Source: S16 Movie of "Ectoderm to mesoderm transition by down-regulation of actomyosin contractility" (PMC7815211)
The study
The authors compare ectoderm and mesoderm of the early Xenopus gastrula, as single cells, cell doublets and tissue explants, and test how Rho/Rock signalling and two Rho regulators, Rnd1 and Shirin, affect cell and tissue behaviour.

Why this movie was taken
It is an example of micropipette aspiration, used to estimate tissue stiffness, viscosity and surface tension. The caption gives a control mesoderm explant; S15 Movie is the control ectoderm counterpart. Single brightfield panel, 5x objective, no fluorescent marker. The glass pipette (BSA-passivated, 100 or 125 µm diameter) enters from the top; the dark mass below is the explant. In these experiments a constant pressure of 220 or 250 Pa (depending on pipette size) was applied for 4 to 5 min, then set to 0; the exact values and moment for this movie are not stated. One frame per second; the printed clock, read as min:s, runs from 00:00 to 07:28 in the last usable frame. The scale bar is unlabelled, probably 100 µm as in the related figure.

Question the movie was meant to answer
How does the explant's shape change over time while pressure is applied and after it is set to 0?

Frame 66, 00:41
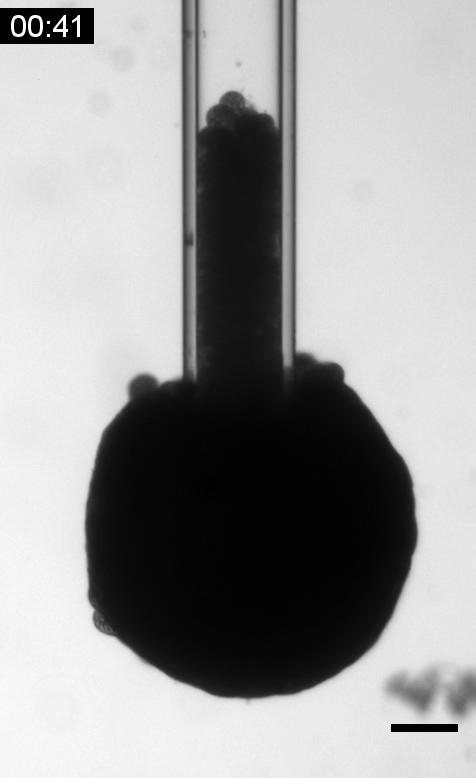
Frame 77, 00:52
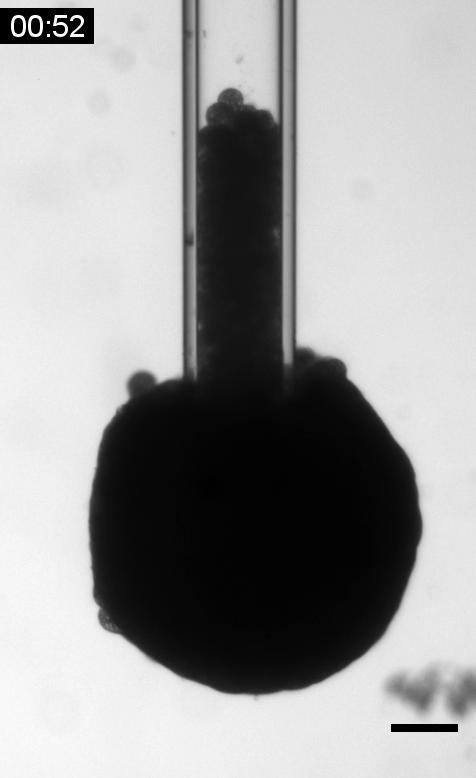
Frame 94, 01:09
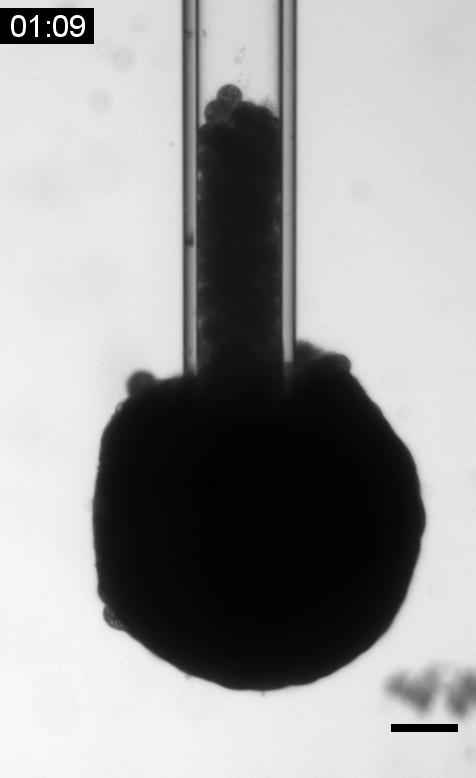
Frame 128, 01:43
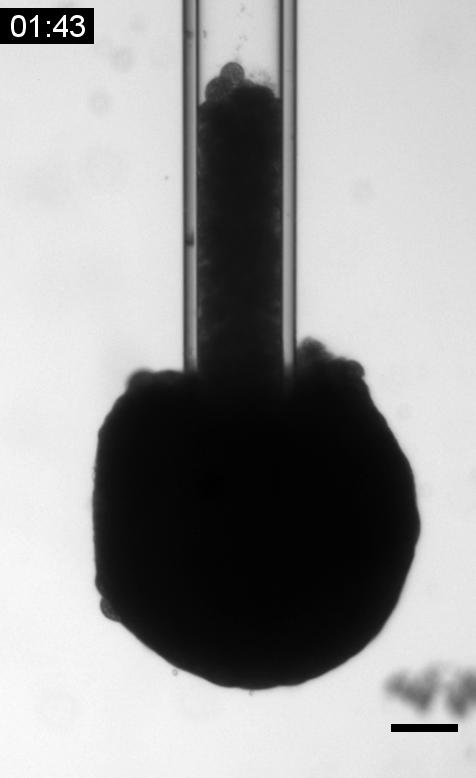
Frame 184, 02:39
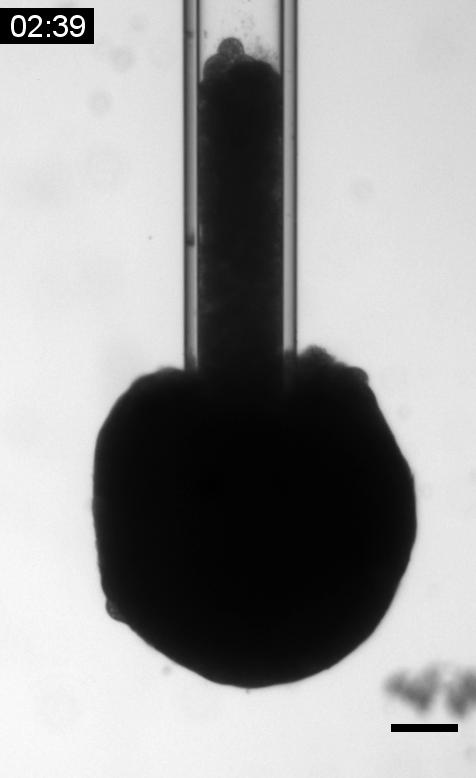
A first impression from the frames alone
Creep speeds up under load, together with a shift of the ball on the rim. In the frames, the creep rises from about 0.4 to nearly 1 µm per second between 01:09 and about 01:25, then eases. Over the same interval the rounded shoulder cell that stood proud up to 01:16 drops into the outline by 01:29, the ball swivels, and the cells heaped against the opposite side of the glass form a peak. A passive viscoelastic material under constant pressure and fixed geometry should not accelerate. Inference: the tissue slipped or yielded locally at the rim, lowering resistance to flow. A pressure change cannot be excluded because no pressure trace is shown.

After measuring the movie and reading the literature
Frog tissue stalls under suction, then speeds up
Two frog embryo explants sucked into a glass tube first rushed in, then stalled (one even pulled back) for about half a minute before flowing in faster at a set suction; a brief active tightening is the leading guess, but the cause was not tested and the pressure was not recorded in the movies.

No pressure trace, inhibitor or repeat exists, so the cause below is inference from one explant per tissue.

In the two pipette movies, both at a stated 250 Pa, tissue entered quickly, stalled and then entered faster (2 of 2). Mesoderm tip speed fell to 0.38 µm/s at 55-65 s, rose to 1.14 µm/s at 85-95 s and eased. The break is at 70 s, and earlier creep extrapolates to 7 µm of further advance by 90 s where 23 µm is seen. Drift and repeated frames do not explain it.

The companion events were partly misread. The ball's main displacement fills the stall, from about 25 to 70 s, and is ending as creep rises. The shoulder cell stays put while its neighbours rise around it, and the opposite heap peaks after the speed maximum. Slip or yield at the rim is therefore not supported as the cause.

Ectoderm shows what needs explaining: its tip retreats at 0.65 µm/s, turns at about 50 s and advances at about 0.7 µm/s. Lowered friction cannot produce retreat. The speed-up is better seen as recovery from a stall.

A dip in suction is the plain alternative. Against it, the ball falls at true release but rises during the stall, in both movies. In ectoderm the whole explant shortens 3.7 percent and lengthens again, and three attached cells draw together by 11 percent in projected area with little in-plane turning. This suggests transient tightening, at about 0.45.

Several results count against that reading. Mesoderm length stays flat rather than shrinking, so shortening is 1 of 2. The ectoderm triangle does not re-expand as creep recovers, and one side slightly lengthens. Volume of revolution rises slightly, so area loss may be flattening or tilt. Wall gaps recur in mesoderm without a stall. Passive tilting or reseating therefore remains a serious rival at about 0.25. My earlier swivel angles were overestimates and are withdrawn.

The paper plots both curves in Fig 10A' and B', dip and bend included, but describes a passive phase followed by linear ones. Its reviewer files do not discuss the stall. The nearest paper opened, PMC3011006, aspirated intact Xenopus gastrulae at 10.8 Pa and saw contraction after electrical stimulation but not from load. Lysate contracts Xenopus epithelium on a similar time scale (PMC12516192). What may be new is the stall of two isolated explants under a strong suction step. Logged pressure, repeats and Y27632 would decide between contraction, pressure and geometry.

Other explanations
(1) Pressure dip then recovery, about 0.2. For: similar clock window on one set-up, no trace. Against: ball rises during the stall but falls at release, 2 of 2; turning points differ (70 s against 50 s). Not excluded.
(2) Passive geometry: the ball tilts, flattens or reseats on the rim and pinches the tongue, then flow resumes, about 0.25. For: ball movement ends as mesoderm creep rises; mesoderm does not shorten; the ectoderm triangle stays small after creep recovers, as out-of-plane turning would give. Against: does not readily make ectoderm retreat against suction; in-plane turn is only about 1.5 degrees.
(3) First reader's slip or yield at the rim, about 0.05. Against: cannot explain retraction; no sudden plug slip seen in kymographs or noisy texture velocities; shoulder and heap changes are slow or later.
(4) Leak past the tongue through wall gaps, about 0.05. Gaps open after slowing begins; a contributor at most.

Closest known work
PMC3011006 (opened) is nearest: Xenopus gastrula micro-aspiration; electrically induced contractions are measured against suction; no evidence that mechanical stimulation induced contraction. Same: species, stage, aspiration. Differs: intact embryo, 10.8 Pa in the loading-rate tests, electrical trigger. Left as new: a stall in two isolated explants, with retraction in one, under a 250 Pa step and no added trigger, in curves already plotted in Fig 10.
PMC12516192 (opened): lysate or ATP contracts Xenopus epithelium, onset 10-20 s, lasting 30-90 s; chemical trigger, no aspiration.
PMC10918254 (opened): wound-triggered calcium and F-actin waves in Xenopus; no aspiration.
PMC10045894 (opened): spheroid aspiration; only cites Guevorkian.
Guevorkian et al. 2011 ('shivering' of aspirated aggregates, recalled): could not be opened, a lead only, and may make this less new.

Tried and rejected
Drift and repeated frames: not the cause. Loose cells at the tip: left, centre and right of the front speed up together. Texture velocities: too scattered to show or exclude internal shortening. Outline-correlation swivel: withdrawn, overestimates turning about 4-fold in ectoderm. Wall gaps as a sign of contraction: withdrawn as support, since they are mainly on one side and return in mesoderm without a stall. Projected ball area as a sign of contraction: withdrawn, since volume of revolution moves the other way in ectoderm. Attached-cell triangle: cells may slide on the surface and out-of-plane turning is not separable. Mesoderm tip fits after about 225 s discarded (tip leaves the tracked window); a check crashed and was rerun as a check. A late ectoderm slow-down at 215-230 s (0.14-0.21 µm/s) is unexplained and fits a second episode or a pressure change. Searches found no direct report.

